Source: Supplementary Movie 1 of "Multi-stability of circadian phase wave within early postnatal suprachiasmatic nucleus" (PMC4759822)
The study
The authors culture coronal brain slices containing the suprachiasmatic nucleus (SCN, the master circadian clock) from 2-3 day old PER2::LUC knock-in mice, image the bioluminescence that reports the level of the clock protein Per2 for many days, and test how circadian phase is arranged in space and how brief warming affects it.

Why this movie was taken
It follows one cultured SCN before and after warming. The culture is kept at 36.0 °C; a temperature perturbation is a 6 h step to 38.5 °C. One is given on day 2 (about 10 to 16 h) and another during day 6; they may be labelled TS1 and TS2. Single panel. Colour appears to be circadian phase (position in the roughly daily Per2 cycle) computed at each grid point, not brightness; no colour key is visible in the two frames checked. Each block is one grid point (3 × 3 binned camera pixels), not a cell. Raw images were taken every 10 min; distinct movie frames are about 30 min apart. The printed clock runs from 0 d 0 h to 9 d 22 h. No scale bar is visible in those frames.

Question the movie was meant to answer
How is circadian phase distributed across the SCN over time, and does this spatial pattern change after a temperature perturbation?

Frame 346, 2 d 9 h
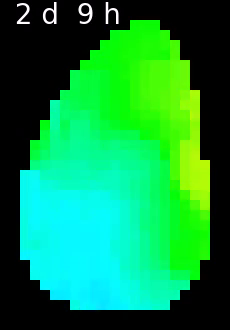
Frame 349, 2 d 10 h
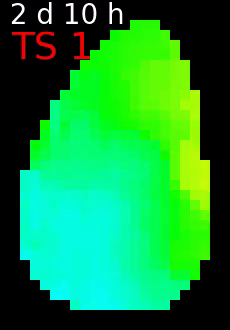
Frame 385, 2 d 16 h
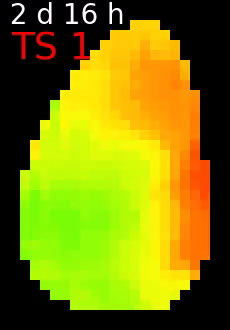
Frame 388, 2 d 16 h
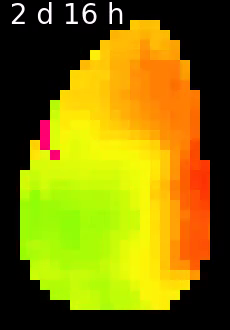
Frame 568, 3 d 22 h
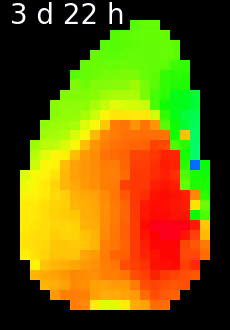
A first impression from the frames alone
Starting clock phase alone may not explain why the two warmings had opposite outcomes. Seen, on a linear phase scale: as displayed at each label, most of the flank meets both heat steps at nearly the same stage (within about 1-2 h). It runs slow and falls behind around the first, but covers about 14 h of cycle in 10 h after the second. The labelled phases may be contaminated by windowed estimation. If I extrapolate the steady pre-heat rhythm (about 1 d 16 h onward) to the first label, the flank match loosens to about 5 h, but the tip then meets both pulses within roughly 3 h of the same stage and still responds very differently. The body's stage differs by about half a cycle either way. Inference: what differs is the network context, since the flank leads the body before the first pulse and trails it before the second, and each time it first moves toward the body's phase. Heat may briefly change coupling or amplitude, letting neighbours pull regions, rather than acting only through each cell's phase response curve. This weakens the notes' main explanation.

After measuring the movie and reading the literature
Same heat, same nominal clock stage, opposite shifts
In one cultured brain clock, spots that met two identical warmings at the same nominal clock stage were delayed by the first and advanced by the second, so one shared response curve at the printed times does not fit, though a mistimed or extra disturbance around the first warming, or regional differences, could explain it.

What cannot be tested comes first: pulse and medium-change times, raw light traces and coupling block are not available, and this is one slice with two pulses. So the cause is open.

The slice was warmed twice for six hours. A rotating pinwheel followed the first warming, near synchrony the second. The paper explains such contrasts by one response curve: near its unstable stage points scatter, elsewhere they gather. The first reader doubted that stage alone suffices.

I turned colour into phase with the paper's key; my fits recover its published first-pulse curve. As displayed, the flank meets both labels at the same stage within about an hour, but the displayed phases begin to change about 12 h before the first label. Extrapolated from earlier cycles, tip and flank stages differ by 2.5 to 4.5 h, and the tip straddles the unstable stage. The tip alone does not refute the paper.

The stronger test uses all well-fitted points. At stages 60-140 deg, 60 of 60 were delayed at the first pulse and 128 of 128 advanced at the second, with similar counts in two other window sets. One simulated fixed curve gives no such split in two sets; in the first-cycle set it can err by 51 deg. In late windows the test fails: 39 of 59 delayed, and two curves fit no better than one.

In both pulses outlying points moved towards the body: 211 of 211 and 204 of 210. Order reached 0.95 after the first pulse too; the pinwheel grew over the next 30-40 h. Opposite outcomes parted late. Fig. 2a shows this without comment.

Three explanations survive. Placing the first onset near 50 h removes most of the mismatch in three sets, and early slipping hints at a disturbance before the label; but such curves slide together easily, and moving the second pulse works as well. Regional curves lower the residual from 55 to 25 deg, yet small within-region matches still oppose. Network pull fits the direction of motion, but neighbour offset adds little beyond phase.

The one other testable slice does not repeat it; its pulses share no stages and fit one curve. In the authors' model two pulses meet at one unstable point. They already say wave shape can alter the curve; new here is only the matched-stage comparison. Verdict: a real misfit to one shared curve at printed times in three of four analyses; mechanism untested, mundane timing at least as likely as coupling.

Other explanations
1) Network context or coupling (the reader), about 25%. For: outliers move to the body from opposite sides (211/211, 204/210). Against: offset from tissue mean predicts no better than phase (56 vs 55 deg); adding local neighbour offset helps little (51 vs 55, 54 vs 58, 32 vs 40, 42 vs 44); flank overshoots to -130 deg; own phase and offset are tied within a pulse.
2) Region-specific or otherwise changed response curves (age, amplitude), about 25%. For: three regional curves, each shared by both pulses, cut the residual to 25-33 deg from 40-58 in three sets, though they carry more parameters; authors say cells' PRCs may differ. Against: still worse than separate curves (14-20), and in 4 of 4 small within-region matched bins outside the late set the two pulses differ strongly, with delay vs advance (7 vs 20, 9 vs 8, 11 vs 15, 7 vs 9 points). In the late set only 3 of 6 bins have opposite sign.
3) Smoothing or extrapolation artefact, about 10%. For: label phases are contaminated; late windows fail; first-cycle control can err by 51 deg. Against: controls stay within 14 deg in the other two sets while data differ by 116-177.
4) Paper's single curve with the unstable point between tip stages: the tip (158-178 vs 90-119 deg) does straddle 0.8 pi, so the tip alone does not refute it; the whole-slice matched test does at printed times only.

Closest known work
PMC4759822 (opened; source, and the nearest): same pulses and the general idea that wave state shapes the curve. New here: only the matched-phase comparison of TS1 and TS2 in this slice and its timing sensitivity. PMC9203024 (opened by passage; same group): heat pulses at 3.3 and 9.6 d, singularities rising over 2-3 days, timing critical; no such comparison. PMC6170461 (opened by passage): medium exchange gives phase-dependent shifts of neonatal Bmal1 but not Per2 rhythms; bears on the disturbance rival only. Buhr and Bechtold known only through the source text.

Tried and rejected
Label phases as pulse phases (contaminated). Offset from tissue mean and local neighbour offset as predictors: no or little gain. Late windows (104-130 h after TS1): test not reproduced; 39 of 59 delayed, common 44 vs separate 45 deg. Only 8-10 grid points in three sets match their own phase across pulses. Automatic label reading in the main movie failed; onsets 58 and 148 h come from the given frame times. Five searches; four relevant to response curves found no matched-phase comparison, openly licensed titles and abstracts only. Corrigendum PMC4860786 not available.

